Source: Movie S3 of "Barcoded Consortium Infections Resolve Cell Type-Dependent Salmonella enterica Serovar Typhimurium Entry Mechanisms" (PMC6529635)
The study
The authors infect cultured human epithelial cells, monocytes and macrophages with wild-type and mutant Salmonella enterica serovar Typhimurium, and compare how the bacteria get into each cell type. One route uses the type three secretion system TTSS-1, which injects bacterial effector proteins into the host cell; other routes do not need it.

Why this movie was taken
Live imaging to complement bulk measurements of entry, here in macrophages (U937 monocytes differentiated with PMA). Both panels show infection with wild-type bacteria expressing GFP (multiplicity of infection 10 to 50). Grey is DIC (transmitted light, shows the cells); green is GFP (the bacteria). Spinning disc confocal, 100x objective, 1 image per 30 s; printed clock in minute:second, 00:00 to 19:30, shown in panel A only. Scale bar 10 µm. Two panels side by side, A and B, show separate fields; the printed labels "TTSS-1 entry" (A) and "non-TTSS-1 entry" (B) are the authors' classification of the events.

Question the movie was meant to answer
When a bacterium meets a macrophage, what do the bacterium and the macrophage surface do, and does this differ between the two panels?

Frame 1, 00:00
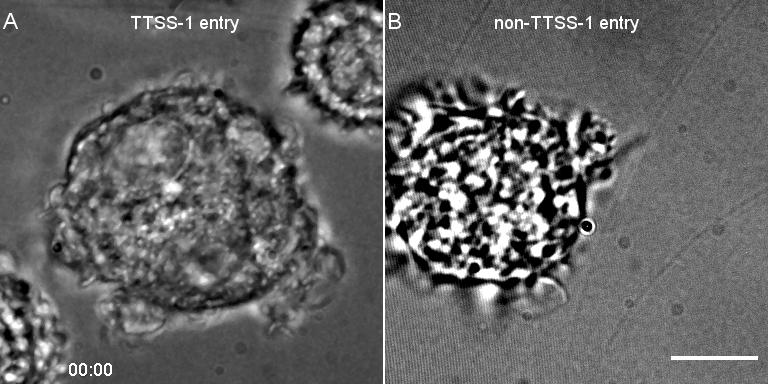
These are U937 monocytes that PMA has pushed into a macrophage-like state: large, adherent phagocytes whose cortical actin constantly builds folds and protrusions. *Salmonella* swims by flagella and, as known from other work, can enter such a cell in two ways. Through TTSS-1 it injects effectors such as SopE, SopE2 and SopB, which activate Rho-family GTPases and drive actin into large ruffles that engulf the bacterium (PMC7224572). Without TTSS-1, host receptors or other adhesive contacts can trigger uptake, often with a closer-fitting membrane. Because both panels use wild-type bacteria, the labels classify events rather than genotypes, and the test is whether the macrophage surface responds differently around each bacterium.

At 00:00 neither field shows a GFP signal, so no bacterium is identifiable yet and this serves as a baseline. The macrophage in A, nearly 30 µm across, is granular with vesicles and already carries thin folds and lobes along its lower margin, so later ruffling must be judged against this resting activity. The macrophage in B has an irregular, protrusive edge and a thin process reaching outward, probably a filopodium or retraction fibre. The crisp ring, roughly 2 µm wide, at its edge lacks GFP and is probably debris rather than part of the cell.

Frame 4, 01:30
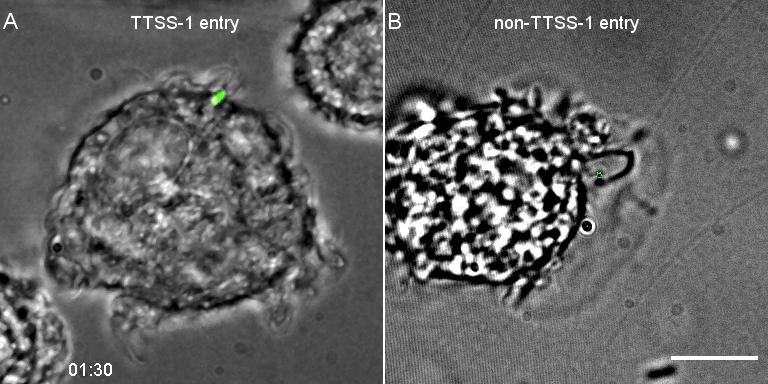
The wild-type bacterium in A has docked on the macrophage and stays there, the first step that would let TTSS-1 inject effectors. The GFP-expressing rod reaches the folds at the upper margin by 00:30, then shifts inward by about 2 µm to lie against the cell edge at 01:30. Folds now stand a little taller around it, but thin folds were already present there, so an effector-driven ruffle is only beginning at most. Whether the membrane has closed over the bacterium cannot be judged.

The macrophage in B extends its surface on the side of the earlier thin process. A narrow projection becomes a loop about 6 µm long, and a faint thin sheet spreads beyond it, probably through actin polymerisation. These protrusions start before a tiny GFP speck appears at the loop's base, so they may be spontaneous exploration or a response to an unseen contact. The speck is too small to confirm as a whole bacterium. A rod in the medium without GFP is probably a bacterium, possibly outside the fluorescence focal plane.

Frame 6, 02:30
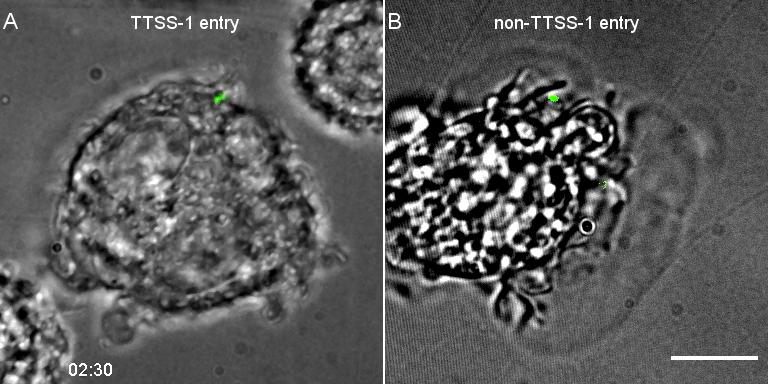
The macrophage in B is spreading: its thin sheet, probably a lamellipodium driven by branched actin, advances roughly 4 µm in a minute and now fans out around much of the visible margin. Folds thicken above and below the cell body, and the earlier loop is lost among them. A bright GFP bacterium is seen at the upper folds only at 02:30, after finger-like folds had already risen there by 02:00. This contact therefore cannot have started the spreading, though the folds may have helped catch the bacterium. The faint GFP speck stays near the former loop. The unlabelled rod left the field by 02:00, consistent with a swimming bacterium.

In A the bacterium remains docked among the folds, without a large ruffle. Its signal looks smaller, probably from tilting or a focus shift, and does not show internalisation. So far the cell labelled non-TTSS-1 is the more active one, so surface activity alone does not identify the route.

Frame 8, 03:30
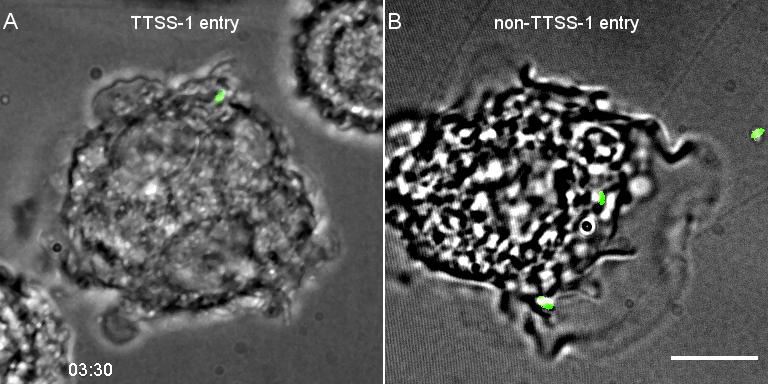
The macrophage in A lengthens the thin folds over the docked bacterium, so that by 03:30 their tip stands about 4.5 µm beyond it. This slow rise at the contact site, three minutes after docking, is what injected effectors activating Rho GTPases and actin assembly could produce, though folds were present here before contact. Between 03:00 and 03:30 the macrophage also raises a broad lobe, about 8 µm wide and 3 µm high, farther along the same margin. Its nearest edge lies some 6 µm from the bacterium, so it is more likely a bleb or spontaneous ruffle than a direct response. The bacterium has barely moved, and engulfment is not resolved.

In B the lamellipodium stops advancing overall and its edge buckles into folds. The faint speck becomes a rod-shaped signal, so it probably was a bacterium. It shifts about 1.6 µm and is now held where the cell body meets the sheet, without a distinct new ruffle. Another stays at the lower folds from 03:00. The upper bacterium has left its folds; one now in the medium may be the same swimmer, which would make that contact transient.

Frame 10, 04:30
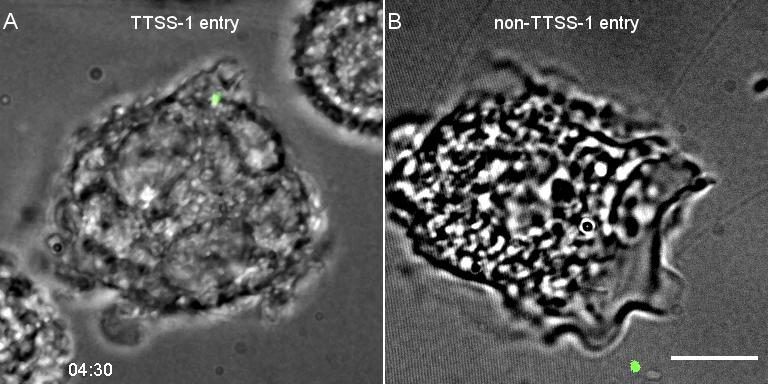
The macrophage in A withdraws its broad lobe within 30 s, while the folds over the docked bacterium persist and by 04:30 gather into a peak about 4 µm high. This contrast separates brief background activity, probably a bleb or spontaneous ruffle, from a sustained response right over the bacterium, where locally injected effectors would be expected to drive actin assembly. The bacterium shifts inward by well under 1 µm, so engulfment remains unproven.

The macrophage in B pulls in its sheet by several micrometres, and the edge thickens into continuous folds, probably as slower branched-actin growth lets retrograde flow and myosin draw it back. Vacuole-like bodies behind the edge could be macropinosomes. The central bacterium lies well inside the cell outline by 04:00, still without a local ruffle, but only because the cell body has spread past it; its signal fades then and is gone at 04:30. The bacterium at the lower folds also disappears by 04:30. Focus loss or departure fits better than entry; one GFP bacterium now lies in the medium below, but its origin is uncertain.

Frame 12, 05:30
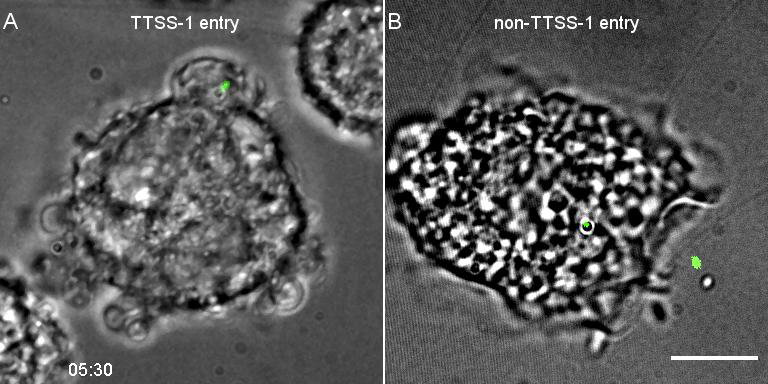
The macrophage in A now raises a broad dome around the docked bacterium, the most specific response so far. The peak rounds out by 05:00 and reaches roughly 8-9 µm wide and 5 µm high by 05:30, carrying the bacterium about 1.7 µm outward within its outline. This fits effector-driven Rho-GTPase activation and actin assembly lifting membrane at the contact site. However, smaller rounded lobes also grow along the lower margin, so blebbing contributes to the background, and the smooth dome could be partly pressure-driven. The bacterium may still lie above or beneath the membrane, so closure is unproven.

The macrophage in B keeps withdrawing its sheet, leaving a thin process, probably a retraction fibre. GFP reappears inside the cell outline at 05:30, overlapping the ring but about 3 µm deeper than the central bacterium's last position at 04:00. It could be that bacterium returning to focus after moving inward, or another one. The ring itself has not moved since the start, although the cell has spread over its position, so it is fixed debris and not a vacuole around the bacterium. No distinct ruffle surrounds the signal. Another GFP bacterium lies just off the edge, apparently free.

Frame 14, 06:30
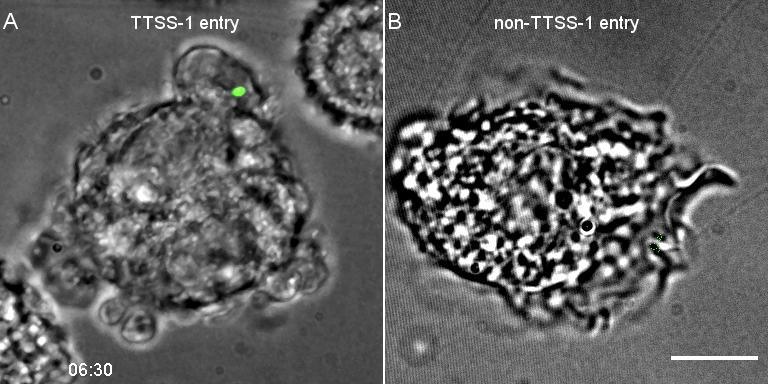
The macrophage in A lifts the dome at the docked bacterium from about 5 to 6 µm high by 06:00, then holds it there, while the bacterium stays within its outline and shifts roughly 1.5 µm toward one flank. Growth and persistence at this site support continued effector-driven actin assembly, unlike the earlier lobe that collapsed within 30 s. However, a smooth rim that rises within 30 s and then stops also resembles a bleb, and lobes elsewhere enlarge too, so widespread blebbing, or spreading host signalling, remains possible. The brighter rod probably reflects better focus, and membrane closure is unproven.

In B, a GFP rod lies against the macrophage edge by 06:00, probably the bacterium that was just outside. By 06:30 a thin curved fold runs past it from the thickened process, and its signal is faint and split. This could be close-fitting uptake beginning, but the fold may belong to ongoing edge remodelling. No dome forms there. The central signal leaves only a trace at 06:00 and none at 06:30; very bright DIC texture can hide weak GFP here, so this loss does not show that the bacterium left.

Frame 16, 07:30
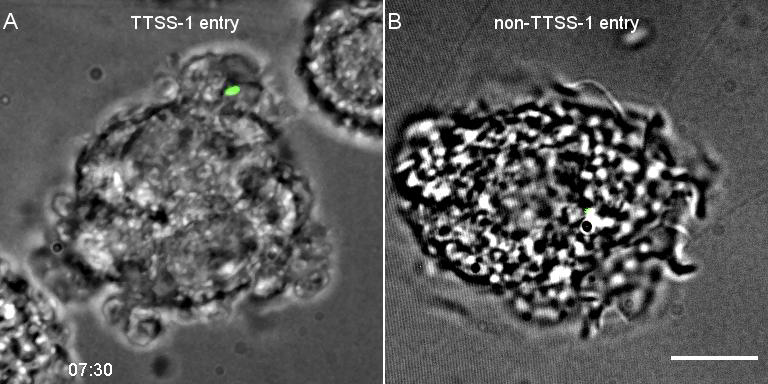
The macrophage in A remodels its dome from a smooth swelling into a folded, lobed protrusion while keeping the bacterium within it. The dome's top drops by roughly 1 µm, internal contours sharpen, and a small lobe buds from its flank by 07:30. This texture fits actin-rich membrane folding over or fusing, as expected in a TTSS-1 ruffle, better than simple pressure-driven swelling. A bleb regaining its actin cortex could look similar. The bacterium moves inward by under 1 µm, and a curved boundary beside it could be a fold or vacuole membrane, so closure remains unproven.

In B, the GFP signal at the edge is gone by 07:00, when a bacterium lies in the nearby medium; its offset GFP and DIC images suggest swimming between exposures. It may be the same cell, which weakens my suggestion of uptake there. The macrophage bends its process into hooked folds, but these hold no visible bacterium. GFP returns beside the central ring by 07:30, supporting a retained bacterium drifting through focus, with no distinct ruffle around it.

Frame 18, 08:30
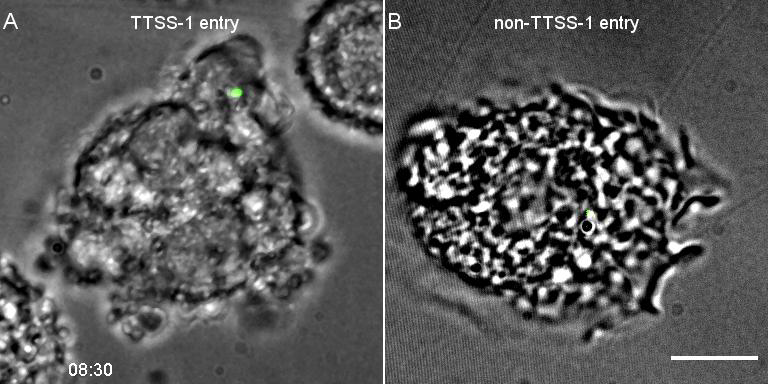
The macrophage in A enlarges the ruffle around its docked bacterium while its other margins keep remodelling. The protrusion rises about 1.7 µm, mostly after 08:00, and broadens by 08:30. Several lobes on the side margins shrink, but one below persists, and at 08:30 a new clear, smooth-rimmed bleb about 2-3 µm wide pushes out on a side margin far from the bacterium. The ruffle is therefore the largest protrusion but not the only active site, so local, effector-driven actin assembly is plausible against continuing blebbing rather than separated from it. The bacterium moves only about 0.5 µm, so membrane is growing out past it. Its GFP outline shortens, probably as the rod tilts; closure remains unproven.

The macrophage in B gathers its remaining thin sheet into fewer, thicker folds, one about 7 µm long, probably as actin retraction continues. These folds form several micrometres from the central bacterium, whose small signal stays in place in every frame. This supports stable retention with no local ruffle, but cannot distinguish surface attachment from uptake. Another bacterium appears at the opposite edge at 08:00 and is gone by 08:30, probably a brief swimming encounter.

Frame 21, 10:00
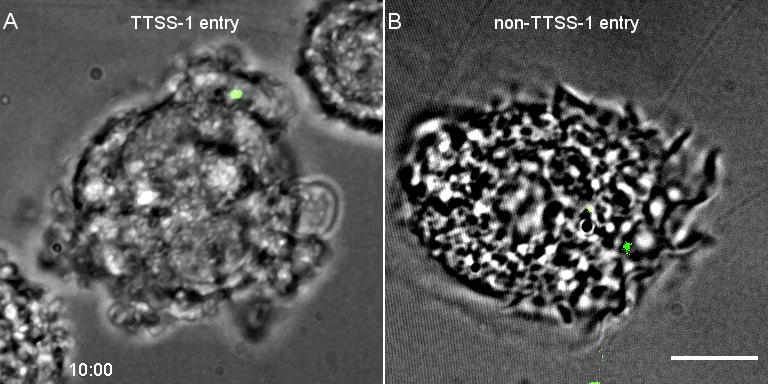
The macrophage in A lowers its ruffle while keeping the docked bacterium near the same place. The protrusion loses about 1 µm of height and breaks into smaller folds, mostly by 09:30, and a dark rim now curves just outside the bacterium, leaving it between these folds and the cell body. This fits actin disassembly after a ruffle has folded over its cargo, but closure is still not visible, and a rim above or below the bacterium would look the same. On another margin, the clear, smooth-rimmed bulge grows from about 2 to 5 µm wide, probably a pressure-driven bleb, with no bacterium seen there. A second bacterium touches the opposite side at 09:30 and is gone by 10:00.

The macrophage in B re-extends folds and thin veils, with rounded, possibly macropinosome-like bodies between them. A new GFP bacterium appears near their base at 09:30 and stays, brighter, at 10:00 beside a roughly 2 µm body. No dome rises there, so close-fitting capture is possible, but surface attachment fits equally. The central signal persists faintly.

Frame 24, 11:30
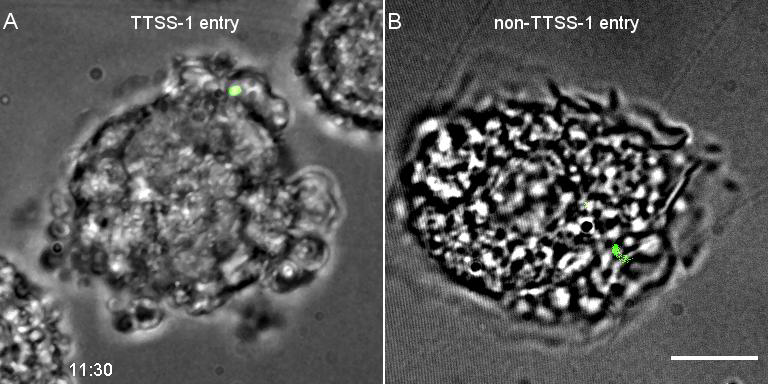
The macrophage in B is bringing its newly held bacterium deeper within its outline without raising a dome around it. The GFP signal shifts about 1 µm inward, mostly by 11:00, while the margin beyond it spreads outward by several micrometres as thin sheets and folds. This makes close-fitting uptake somewhat more likely than at 10:00, but the bacterium could still be riding on the upper surface. From 10:30 its signal has a bright end and a dim tail, together about 2-3 µm long, probably one tilted rod, though two adjoining bacteria are possible. The neighbouring rounded body changes shape, as a macropinosome or a space between folds might. The central signal drops to a trace at 10:30 and returns faintly by 11:30, as a retained bacterium near the focal limit would.

In A, the macrophage keeps a rim arched outside the docked bacterium. At 10:30 the arch runs smoothly from above the bacterium down the flank; by 11:30 clefts divide it into upper folds, a short cap over the bacterium and a rounded side lobe. The bacterium shifts only about 0.5 µm outward. Membrane overhanging the bacterium favours engulfment, but closure remains unproven. Elsewhere, the clear bleb gains internal contours and a wrinkled rim, probably as an actin cortex reassembles, so its surface behaviour is independent of visible bacterial contact.

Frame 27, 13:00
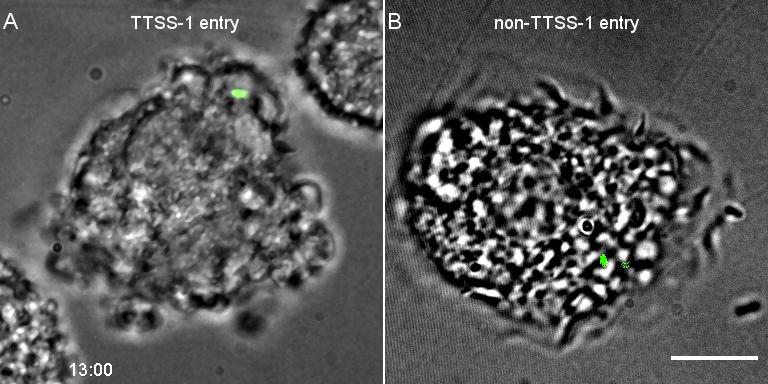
The macrophage in A reshapes the rim over its docked bacterium from a notched cap and side lobe into one rounded arch. The clefts fill mostly by 12:30, although one remains beside the arch at 13:00, while the bacterium moves only about 0.5 µm. Because a rim has curved outside the bacterium for about three minutes, its persistence makes engulfment more likely, but a rim passing above or below the bacterium would look the same. The longer GFP outline probably means the rod lies flatter. The bleb on the side margin shrinks, as expected once a rebuilt actomyosin cortex contracts.

In B, the bright GFP signal moves nearly 2 µm farther inward, mostly by 12:00, then stays put, while the dim one hardly moves. Two bacteria now fit better than the single tilted rod I favoured. The inward step could be transport in a tight vacuole or surface drag by retrograde flow. The macrophage draws in its sheets, and no dome forms around either bacterium. The central signal, within about 1 µm of the same place since 07:30, is lost by 13:00, probably through focus.

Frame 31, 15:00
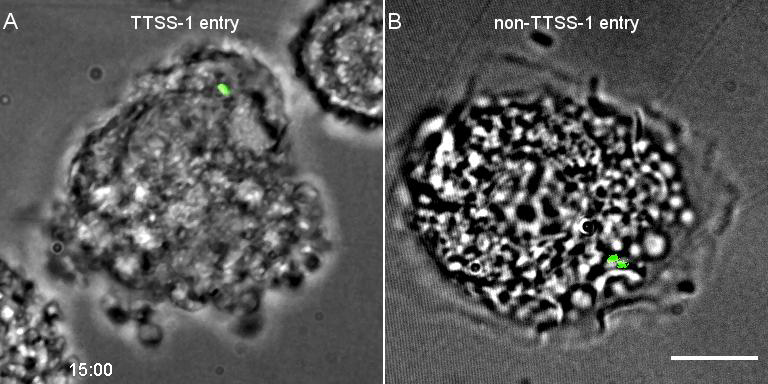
The macrophage in A merges its ruffle into the neighbouring margin, leaving one broad arch with the bacterium well inside it. The notched folds smooth out gradually, while the bacterium slides nearly 2 µm along the cell edge, fastest after 14:30, and ends about 4-5 µm behind the outer rim, roughly 1 µm deeper than before. This fits actin disassembly and relaxation of a ruffle that has folded over its cargo, so engulfment gains support. Small blebs continue on other margins, and sealing remains unproven.

In B, the two bacteria draw together, their spacing falling from about 2.5 to just over 1 µm. The bright one moves outward by about 1 µm, mostly by 14:00, so its earlier inward step was not steady transport into the cell. The other brightens by 15:00, supporting two bacteria. A curved fold or vacuole edge, about 5 µm long, appears beside them, but no dome forms. A third GFP signal lasts one frame, at 14:00, about 5 µm from the central bacterium's last position, so it is probably a passing swimmer rather than that bacterium.

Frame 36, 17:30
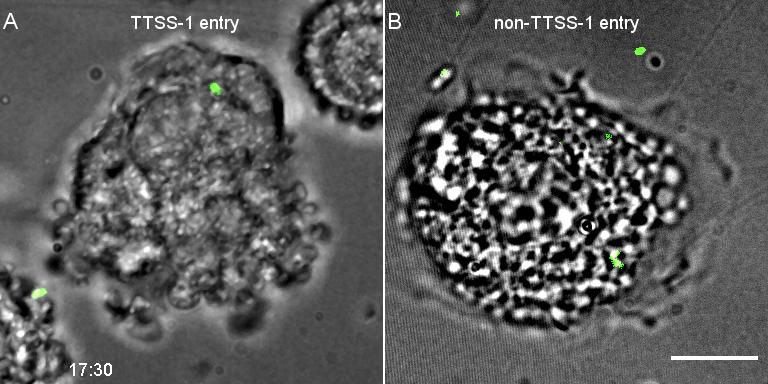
The macrophage in A has absorbed its ruffle into a smooth margin, and the bacterium stays behind it. The notched inner folds are gone by 15:30-16:00, leaving a tight, smooth rim that fits a relaxed actin cortex. The bacterium moves about 1 µm, away from that rim, and ends beside a large rounded contour, probably the nucleus, which has become clearer. This placement favours internalisation, but a bacterium overlying the cell would look the same. Another bacterium rests at the lower margin until 16:30; by 17:00 one sits on the neighbouring macrophage, perhaps the same swimmer.

In B, the paired signal stays within about 0.5 µm and becomes one bent outline, roughly 2-2.5 µm long, from 16:30. Two touching bacteria, possibly sharing a compartment, fit, though one tilted or dividing rod is possible again. The curved fold beside them disappears by 16:00, so it was probably a transient fold rather than a vacuole edge. No dome forms, while the outer folds thin and retract. A swimmer lingers at the upper margin at 16:30-17:00, then leaves or loses focus.

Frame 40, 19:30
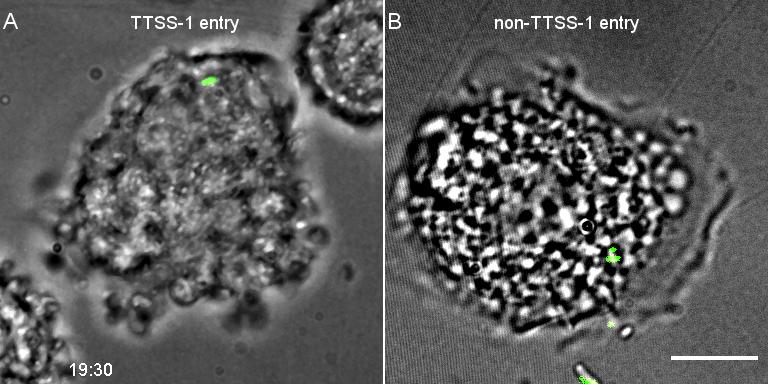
The macrophage in A keeps its bacterium beneath a flattening margin, with no new ruffle. The arched rim straightens, mostly after 18:30, as cortical relaxation or reshaping would produce, while the bacterium moves about 1 µm back toward it. The probable nuclear contour fades with focus, so their closeness no longer supports internalisation. Small blebs persist elsewhere.

The macrophage in B spreads again: folds gather into a nearly continuous edge around a thin sheet, probably renewed lamellipodial actin. Its two-part GFP signal shifts under 1 µm, supporting stable retention. Another GFP signal, within the upper part of its outline, moves about 2.3 µm inward by 19:00, then disappears; uptake, surface drift and focus loss all fit. A bacterium also contacts the lower margin at 19:00 and has left that spot by 19:30, without raising a dome.

Overall, A showed a contact-centred ruffle that grew, folded and relaxed, as expected for TTSS-1, whereas B held bacteria amid general folding. Sealing was never resolved in either panel.

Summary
PMA-differentiated U937 macrophages continually remodel their actin cortex, and *Salmonella* meets this moving surface by swimming. In A, a bacterium reaches the upper folds by 00:30 and stays. Folds over it lengthen by 03:30, while a lobe some 6 µm away appears and collapses within 30 s. By 05:30 a dome carries the bacterium outward; it reaches about 6 µm high by 06:00, becomes folded by 07:30, rises again by 08:30 and subsides by 10:00. A rim curves outside the bacterium from about 09:30 and merges into a smooth margin by about 16:00, leaving the bacterium within the cell outline. This sequence fits TTSS-1 effectors activating Rho GTPases, followed by actin disassembly, although blebs form elsewhere throughout.

In B, the macrophage spreads from 01:30, retracts and spreads again. Several bacteria touch and leave. One meets the margin by 01:30, lies inside the outline by 04:00 as the cell spreads past it, and is probably the central signal seen with gaps until 12:30. Another appears among folds at 09:30 and remains as a two-part signal to 19:30. Neither raises a dome.

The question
Partly answered. In A, the macrophage raises a large, contact-centred protrusion around a persistently docked bacterium (04:30-08:30), then folds and absorbs it (09:30-16:00). In B, bacteria touch briefly or are retained while sheets and folds move elsewhere, and no dome rises at any contact (03:30, 07:30, 13:00, 19:30). The local responses therefore differ, although both surfaces are active. The movie cannot establish the route: both panels use wild-type bacteria, each shows one main cell, and neither effectors nor actin are labelled. Nor can it show membrane sealing, so whether the bacterium in A, or any in B, was fully inside remains unresolved.

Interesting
1. The dome in A forms about four to five minutes after docking and is smooth at first. In the same study's TTSS-1 movies, a HeLa cell raises spiky folds about 80 s after contact, and an undifferentiated monocyte ruffles as its bacterium appears and flattens within about two minutes. The slower, rounder response here may mean that cortical weakening and pressure contribute as well as actin polymerisation. Confidence is low to moderate. Imaging LifeAct and a membrane marker, with Arp2/3 or myosin II inhibition, would separate these forces.

2. The visible contacts in B raise no dome, despite the wild-type genotype. In other work, only part of a *Salmonella* population expresses TTSS-1 (PMC6173691), so individual bacteria may differ; host state or brief contact could also explain this. Confidence is low. A TTSS-1 reporter alongside an effector-translocation assay, with an *invG* mutant control, would test it.

3. The two signals in B converge from about 2.5 to just over 1 µm by 15:00 and then stay together. They could share a compartment, be drawn together on the surface, or be one tilted or dividing rod. Confidence is low. Z-stacks with a membrane marker and outside-only antibody staining would decide.

